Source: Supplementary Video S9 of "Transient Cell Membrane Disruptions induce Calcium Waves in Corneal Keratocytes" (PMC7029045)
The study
The authors use a multiphoton laser to make a small tear in the plasma membrane of one corneal stromal cell (keratocyte), from human or mouse, and record calcium in that cell and the cells around it under different media and drugs.

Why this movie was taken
It belongs to the tests of where any calcium signal comes from. Cultured primary mouse (C57BL/6) corneal stromal cells are in K-SFM, a calcium-free medium, with ryanodine (50 µM, 1 h), used to block calcium release from internal stores. Green is the calcium dye Cal-520-AM, brighter when calcium rises. The red circle marks the laser target on the source cell; the targeted region is 9 µm across. Single panel, 20x objective, 1 scan per second, 50 scans (about 50 s); no printed clock or scale bar. The exact frame of the laser pulse is not stated. The grey-blue strip at the left edge, with a green block in the first frame, is not explained.

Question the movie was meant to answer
In calcium-free medium with ryanodine, does calcium change in the targeted cell or in other cells after the laser pulse, and if so when and where?

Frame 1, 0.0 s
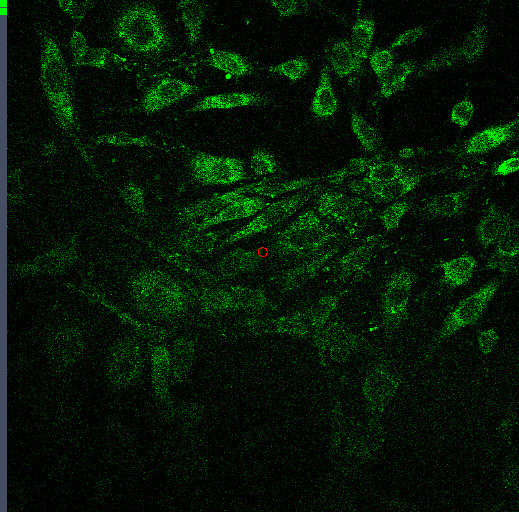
These corneal stromal cells, the fibroblast-like keratocytes that maintain the collagen matrix of the cornea, appear to be at rest. They normally keep cytosolic calcium near 100 nM by pumping it out across the plasma membrane and into the endoplasmic reticulum (ER). A membrane tear would ordinarily let calcium flood in from outside, where it triggers resealing, and ryanodine receptors could amplify the rise by releasing ER calcium. In other cell types, wounded cells also alert neighbours through gap junctions or leaked ATP, which acts through purinergic receptors and IP3.

Here calcium-free medium removes most of the inward gradient and ryanodine should block its receptors. IP3 receptors are not directly blocked, and the ER may still hold calcium, so the test is whether any signal survives.

The culture mixes slender spindle cells, compact cells and broad, flat ones, with overlapping processes in the centre. Many show Cal-520 in the cytoplasm around a dimmer nucleus. The target lies at the margin of a faint, spread cell, and neither it nor its neighbours shows a calcium flare. The few brighter cells far from it are probably thicker or more heavily dye-loaded, since Cal-520 brightness alone cannot compare calcium between cells. This frame is therefore each cell's own baseline.

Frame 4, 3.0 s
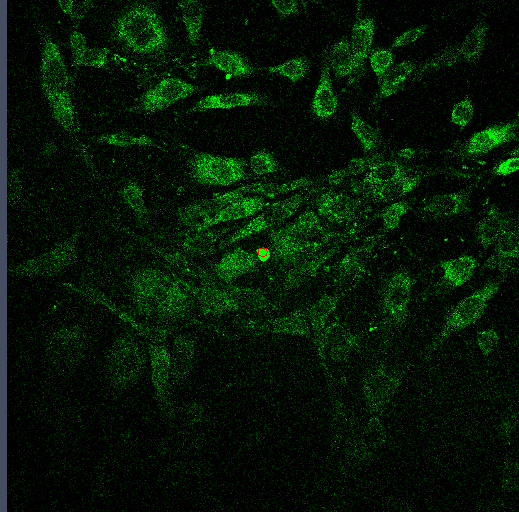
The laser has struck between the first two scans: by 1 s a saturated, sharp-edged spot fills the target, and it persists to 3 s. Free calcium would diffuse out of a region this small in about a second, so the spot is probably fluorescent laser-damaged material rather than a calcium reading.

The more informative change is in the faint cell beside the target, probably the source cell. Its oval body, likely including the nucleus, roughly doubles in brightness by 1 s and is almost threefold brighter by 3 s. Leakage through the tear should lower its Cal-520 signal, so this suggests a clear cytosolic and nuclear calcium rise. The calcium could come from ER stores through unblocked IP3 receptors, from damaged organelles or from residual calcium outside; cell rounding could add a little by concentrating the dye.

The broad cell across the target also brightens by about half at its near edge by 1 s, while its centre rises more slowly and its dim nucleus becomes less distinct. Either it is starting to respond, or a thin part of the source cell overlaps it. Cells farther away stay at baseline, so no calcium wave has spread within 3 s.

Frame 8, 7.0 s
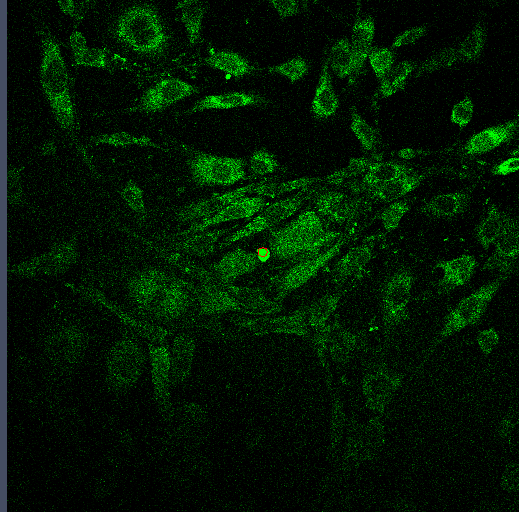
A delayed calcium rise is now developing in the neighbours, even with calcium-free medium and ryanodine. The broad cell across the target brightens steadily from 4 s and has about doubled by 7 s; its formerly dim nuclear area now matches the cytoplasm, as expected if calcium enters through nuclear pores. This strengthens the earlier, tentative reading of a weak response. A spindle-shaped cell alongside it follows: Cal-520 rises first at its end nearer the wound, at about 5 s, and fills its length by 7 s, so calcium release sweeps along the cell.

Intact neighbours have little external calcium to draw on, so their ER is the likely source, probably through IP3 receptors. The lag of seconds would suit ATP diffusing from the wound and acting on P2Y receptors, or IP3 passing through gap junctions; the movie cannot separate these. Slender cells equally close to the target have barely changed so far, so responsiveness or coupling probably differs between cells.

The probable source cell peaks at about 4 s and by 7 s has lost roughly a third of its rise, through calcium removal or dye leakage. Distant cells remain near baseline.

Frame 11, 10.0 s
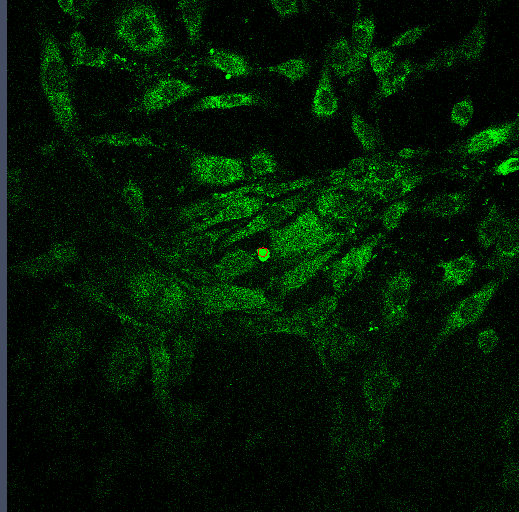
The calcium response is recruiting a second set of cells, so it now spreads beyond the first responders. A cell beyond the responding spindle cell, roughly 90 µm from the wound judging by the 9 µm target, doubles in brightness between 7 and 8 s and stays high, its processes now filled with signal. A cell on the other side of the source cell, about 45 µm from the wound, rises by 9 s and has doubled at 10 s.

That second cell is nearer the wound yet later, so distance alone does not set the delay; receptor number, IP3 threshold or coupling probably differs between cells. A spread of this size within seconds suits diffusing ATP, but gap-junction relay remains possible. With ryanodine and little external calcium, IP3-sensitive ER stores are still the likeliest source.

The broad neighbour and spindle cell hold most of their raised signal, while the probable source cell keeps fading. A compact cell about 80 µm away begins to brighten at 10 s and its dim nucleus becomes less distinct; most distant cells stay at baseline.

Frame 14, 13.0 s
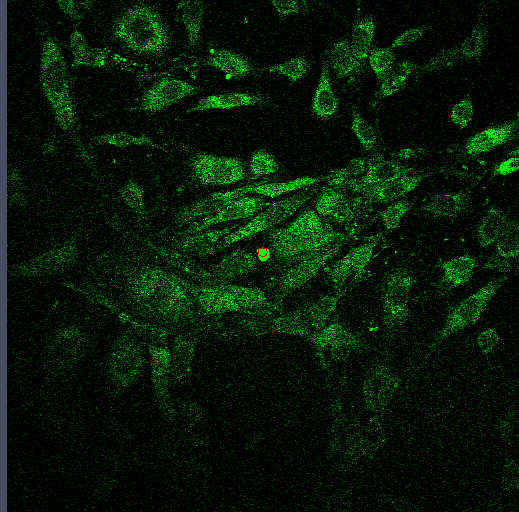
The calcium response is now recruiting a third set of cells while some early responders begin to recover. Slender cells on the far side of the wound from the responding spindle cell brighten: the nearest rises at 12-13 s from its outer end, and one farther out jumps at 13 s. Their earlier silence was therefore delay rather than unresponsiveness. At 13 s a faint cell roughly 110 µm from the target doubles its signal at one end, and a compact cell about 90 µm away brightens by half and loses its dim nucleus. A body abutting the 45 µm responder on the side away from the wound is also rising; as it lags that responder by about 3 s, the two are probably separate cells.

These scattered cells switch on in several directions within a couple of seconds, which fits ATP diffusing through the medium and crossing each cell's own P2Y-IP3 threshold. Relay through contacting processes is still possible.

The first spindle cell dims, probably as SERCA and plasma-membrane pumps clear calcium that the medium cannot replace. The broad neighbour stays raised, and the probable source cell fades further.

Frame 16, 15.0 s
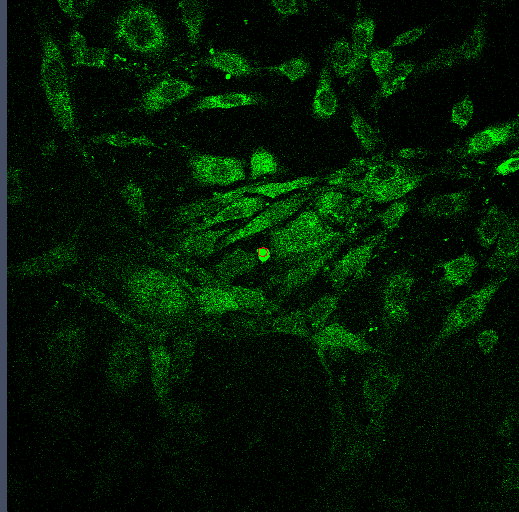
The calcium response is still moving outward while some early responders recover. At 15 s signal starts to rise about 140 µm from the target along one margin of a cell with a still-dark nucleus; the riser is probably a spindle cell overlapping it. A large, blurred cell about 110 µm away on the opposite side has been brightening since 13-14 s. The triangular cell that lit at 13 s, also about 110 µm away, now has signal out into its processes, and the compact cell beyond the slender cells has doubled its baseline. The nearest slender cell fills along its length, as if release begun at its outer end had spread through it.

Reaching about 140 µm by 15 s is roughly what free diffusion of a molecule the size of ATP would allow, though relay through these overlapping cells remains possible.

The first spindle cell dims further, while the broad neighbour holds. Beyond the source cell, the 45 µm responder starts to dim just as the body abutting it climbs towards its peak; calcium would even out within one cytoplasm, so these opposite changes point to two cells. The probable source cell shows no second rise.

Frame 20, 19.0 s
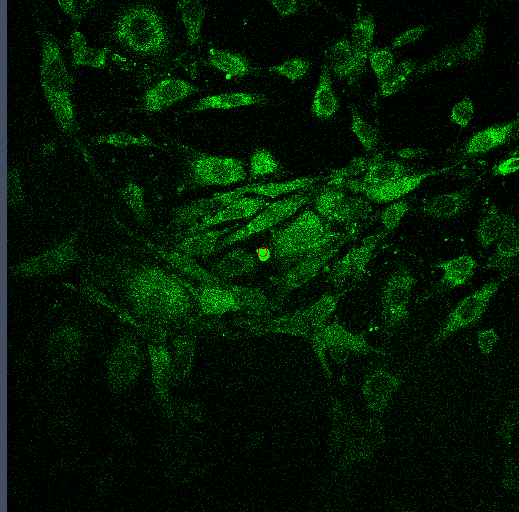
The calcium response is still recruiting cells at its edge while earlier responders recover, so each cell gives its own staggered transient. About 140-160 µm from the wound, the spindle cell overlapping the dark-nucleus cell strengthens from 16 to 17 s and by 19 s its signal extends into a long outward process. A small cell about 75 µm away brightens gradually, and so does a thin strand beyond the source cell. The large blurred cell about 110 µm away reaches its peak at 16-17 s.

The responders at about 90 and 110 µm fade, the latter's nuclear outline reappearing, probably because SERCA and membrane pumps outpace a falling IP3-driven release from the ER. The 45 µm responder has lost most of its rise, while the body abutting it stays at its peak with a sharp border between them. The broad neighbour stays raised, with only a slight decline. Late cells lying nearer than earlier ones argue against a simple diffusion front; differing P2Y-IP3 sensitivity or relay could explain them. The probable source cell is almost back to its starting brightness.

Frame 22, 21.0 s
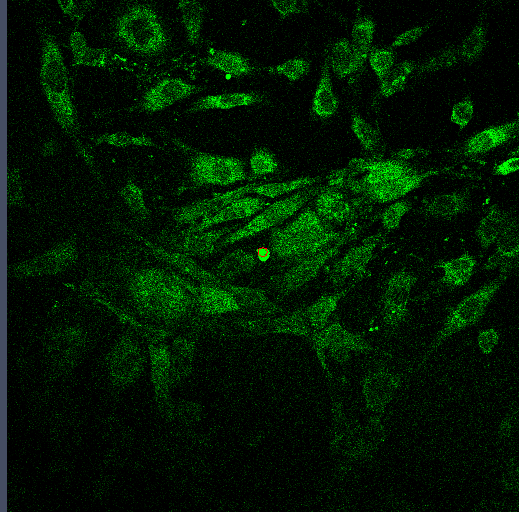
The dark-nucleus cell about 140 µm from the wound now fires its own calcium transient. Cal-520 rises through its body at 20 s, and by 21 s its nucleus is as bright as its cytoplasm, at about three times its baseline. The spindle cell overlapping it had been bright since 16-17 s. Calcium usually fills a nucleus within about a second of the cytosol, so this gap supports two cells responding in turn rather than one cell filling slowly. Touching cells firing several seconds apart could reflect relay through gap junctions or locally released ATP, or simply a higher P2Y-IP3 threshold in the later cell. The small cell about 75 µm away is also still brightening.

Nearer the wound, recovery dominates. The broad neighbour fades slightly, the nuclear outline of the 110 µm triangular responder sharpens, and a compact cell at about 90 µm regains its dim nucleus. Pumps are probably clearing calcium as store release wanes; SERCA would return some to the ER, while calcium exported into this medium is largely lost. The probable source cell stays faint, so these late transients need no continuing calcium rise there.

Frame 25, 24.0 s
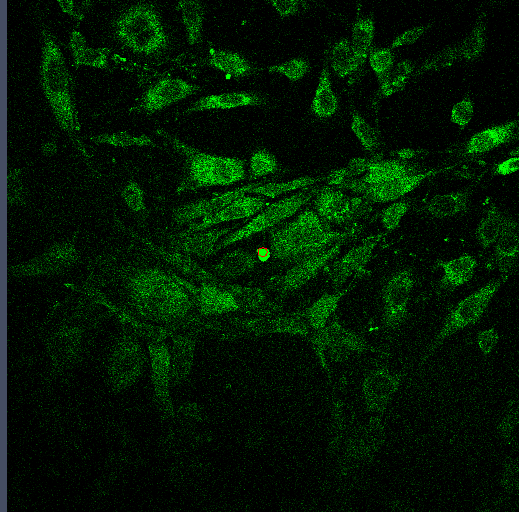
The calcium response continues to recruit as others recover. The small cell about 75 µm from the wound, rising slowly since about 17 s, reaches its peak at 24 s with roughly twice its starting signal. A broad cell about 95 µm away begins to respond: Cal-520 rises in the thin process that points away from the wound at 22-24 s and at 24 s enters that end of the body, while the side facing the wound is unchanged. The first spindle cell, which had lost most of its earlier rise by 19-20 s, brightens again from 22-23 s. A second release without external calcium suggests that SERCA has partly refilled its ER and that IP3 is still present.

The dark-nucleus cell about 140 µm away stays bright at 22 s and fades by 23-24 s, although Cal-520 still fills its nucleus and cytoplasm alike. Its peak lasted only a few seconds, whereas the broad neighbour stayed raised for more than ten, so response duration varies between cells as well as delay. The triangular cell about 110 µm away also dims. The probable source cell stays faint.

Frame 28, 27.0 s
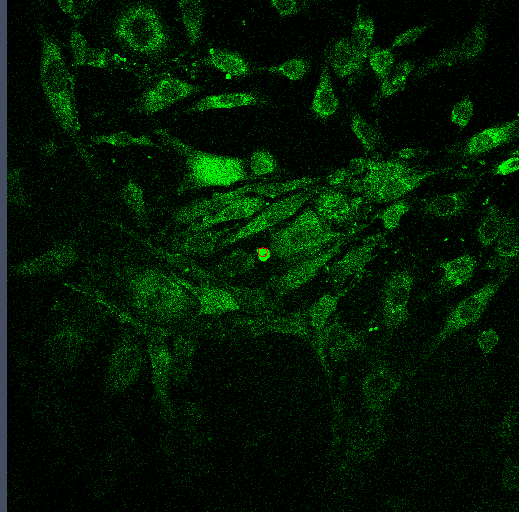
A broad cell roughly 95 µm from the wound now completes one of the movie's strongest transients. Calcium enters it from the side away from the wound: its outward process and far end were already raised at 24 s, the centre fills at 25 s, hiding the dim nucleus, and the end facing the wound follows only at 26-27 s. The front therefore runs toward the wound at roughly 20 µm/s.

This sweep probably reflects local IP3-receptor opening that calcium-induced release carries through the ER. Starting in the far process does not rule out ATP from the wound, since a receptor-rich site may fire first, but relay from a cell on that side is also possible, although no neighbour there visibly rises beforehand. The compact cell beside it barely changes, perhaps because it is still recovering from its own transient at 13-18 s.

The first spindle cell is high again, near its second peak, and a small cell about 110 µm away that flashed at 13-15 s also brightens a second time. Some cells therefore release calcium repeatedly. Elsewhere recovery continues: the dark-nucleus cell about 140 µm away dims further. The probable source cell stays faint.

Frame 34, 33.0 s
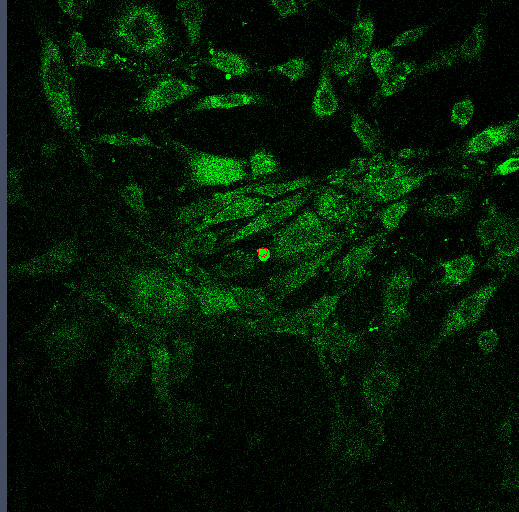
The culture is now mostly recovering, and no convincing new cell fires strongly in these six seconds. The broad cell about 95 µm from the wound holds its high Cal-520 signal to about 31 s, then declines, and its nucleus is still at least as bright as the cytoplasm at 33 s. Its outward process fades somewhat faster than its body, perhaps because a thin process has more membrane, and so more pumps, for its volume.

A rise that sweeps through the cell in about three seconds and a slower fall suits regenerative release from ER stores, probably through IP3 receptors, followed by pump-driven clearance. The spindle cell beside the broad neighbour holds its second rise to about 30 s and then fades, so a repeat release also ends within about ten seconds. The cell about 140 µm away dims further and turns patchy, while a small cell next to it stays slightly raised. The probable source cell stays faint, with no second rise, and is now a little dimmer than at the start, which suggests that it has lost dye.

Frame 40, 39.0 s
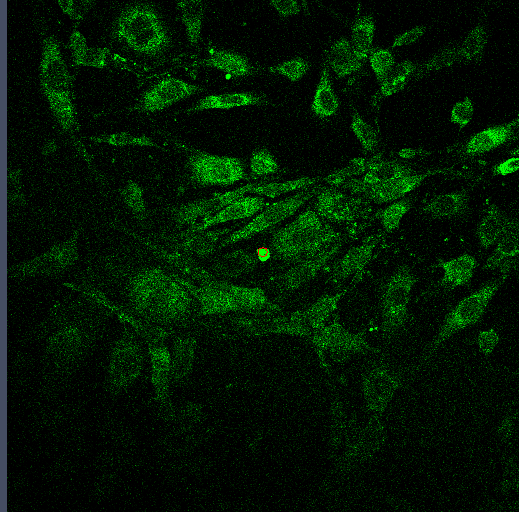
Cells that had already fired now fire again. The responder about 45 µm from the wound, on the far side of the source cell, first rose at 9-11 s and was back near baseline by about 21 s; it brightens a second time at 34-36 s, almost to its first peak, and stays raised to 39 s. The body abutting it, raised since its own later first transient, is only slowly declining, so the pair look alike again. The triangular cell about 110 µm away, which first lit at 13 s, also rises again from about 37 s, more weakly than before. Two slender cells show slight second rises at about 35 s.

Repeats roughly 25 s apart suggest that IP3 lingers and that IP3 receptors reopen once SERCA has refilled the ER, since the medium supplies little calcium. In wounded corneal endothelial cultures, many cells similarly show IP3-linked oscillations during the wave, with fewer peaks when external calcium is removed (PMC6409003). A second pulse of ATP or relay from a neighbour is also possible.

The broad cell about 95 µm away regains a faint nuclear outline, consistent with continued pumping. The probable source cell remains faint.

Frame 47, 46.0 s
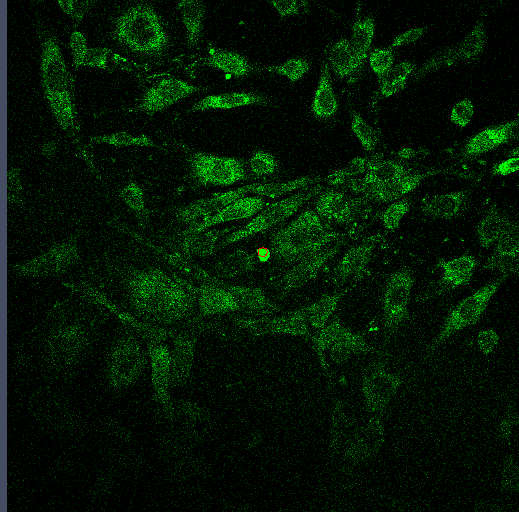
The culture is in recovery, with no convincing new responder in these seven seconds, although one repeat transient is still running. The triangular cell about 110 µm from the wound reaches its second, smaller peak at about 40-44 s and fades by 46 s. A smaller repeat could mean a partly refilled ER or less IP3. The responder about 45 µm from the wound declines from 40 s and is close to its baseline by 46 s, while the body abutting it remains brighter. Calcium mixes freely within one cytoplasm, so this separate decline, like the separate rises, favours two touching or overlapping cells over two halves of one. Its second transient lasted roughly ten seconds, probably ending as pumps outpaced a falling IP3-driven release from the ER.

The broad neighbour fades a little more, close to its starting level. The probable source cell stays faint, with no second rise, and the target spot is still saturated and unchanged. That persistence long after the neighbours' calcium has peaked and fallen strengthens the reading of laser-damaged material rather than a calcium signal.

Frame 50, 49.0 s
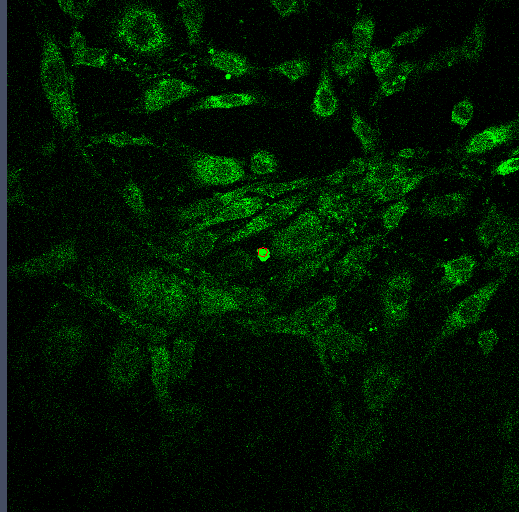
The culture keeps recovering, with no convincing new responder by the last scan. The repeat responder about 45 µm from the wound returns to its starting level by 49 s and the triangular cell about 110 µm away nearly does, as pumps probably finish clearing their calcium. The strong responder about 95 µm away is also close to baseline, its dim nucleus distinct again. The body abutting the 45 µm responder is among the few cells still raised.

Over the whole movie, the probable source cell rises almost threefold by 3-4 s and then sinks below its starting brightness, probably through dye loss. Neighbours fire staggered first transients from about 4 to 25 s, out to about 140-160 µm, and at least three of them fire again between about 23 and 44 s. The intercellular signal therefore survives calcium-free medium with ryanodine, so it probably needs neither calcium entry nor ryanodine-receptor release. IP3-sensitive ER stores remain the likeliest source, although this movie alone cannot show that ryanodine blocked fully, or separate diffusing ATP from gap-junction relay.

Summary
Keratocytes hold cytosolic calcium low by pumping it out of the cell and into the ER, so a wound signal can raise it from outside or from stores. Here calcium-free medium and ryanodine should block most entry and one store-release route.

At 0 s the culture is at baseline. By 1 s the target holds a saturated spot, probably laser-damaged material, and the probable source cell has doubled its signal; it peaks almost threefold up at 3-4 s, then sinks below its starting level. The broad neighbour across the target rises from 4 s, a spindle cell beside it at 5-7 s, a cell about 45 µm away at 9-11 s, and cells about 90-110 µm away between 8 and 15 s. Two overlapping cells about 140 µm or more away respond at 15-17 and 20-21 s, and a broad cell about 95 µm away at 24-27 s. At least three cells fire twice: the spindle cell again from 23 s, the 45 µm cell at 34-39 s and a triangular cell about 110 µm away at 37-44 s. By 49 s most responders are near baseline.

IP3-driven ER release, triggered by ATP or gap-junction relay, is the likeliest mechanism, but it was not tested here.

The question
Yes, in both. In other cells calcium rises after the pulse, beginning in the adjacent cell by about 4 s and reaching at least 140 µm by 15-21 s. The 0, 10 and 21 s frames show this; the 27 s frame shows a late first response, and the 39 s frame shows repeats.

In the targeted cell the rise is immediate, strong and brief, already clear at 1 s. The cell's identity is inferred, and rounding or dye leakage could alter the signal. The persistent target spot should not be read as calcium; a saturated spot also persists in the companion mouse movie with the calcium buffer BAPTA-AM.

In the companion mouse movie in the same medium without ryanodine, the source cell and about four or five others respond, so ryanodine gives no sign of suppressing the spread. With thapsigargin, which empties the ER, only the source cell and the cell area touching it brighten, which supports ER stores as the neighbours' source. These are single movies with different cell densities, and none shows whether ryanodine blocked fully.

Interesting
1. Some cells fire twice, about 20-27 s apart, with little external calcium. This suggests ER refilling and lasting IP3, as in the oscillations of wounded corneal endothelium (PMC6409003). The repeats are clear, the cause is not. Apyrase added after the first transient, or a phospholipase C blocker, could test it.

2. Calcium enters the 95 µm cell through the process pointing away from the wound at 22-24 s and crosses the body toward the wound by 26-27 s, at roughly 20 µm/s. This could mark a receptor-rich site or input from a cell on that side. I am fairly sure of the direction, less of the speed at one scan per second. Local ATP puffs or IP3 uncaging with faster imaging would test it.

3. First responses do not follow distance strictly: a cell about 90 µm away fires at 8 s, before one at 45 µm, and the 95 µm cell fires after those at 140 µm. P2Y-IP3 thresholds or indirect relay could explain this. Apyrase, gap-junction blockers and uniform ATP doses could separate these.

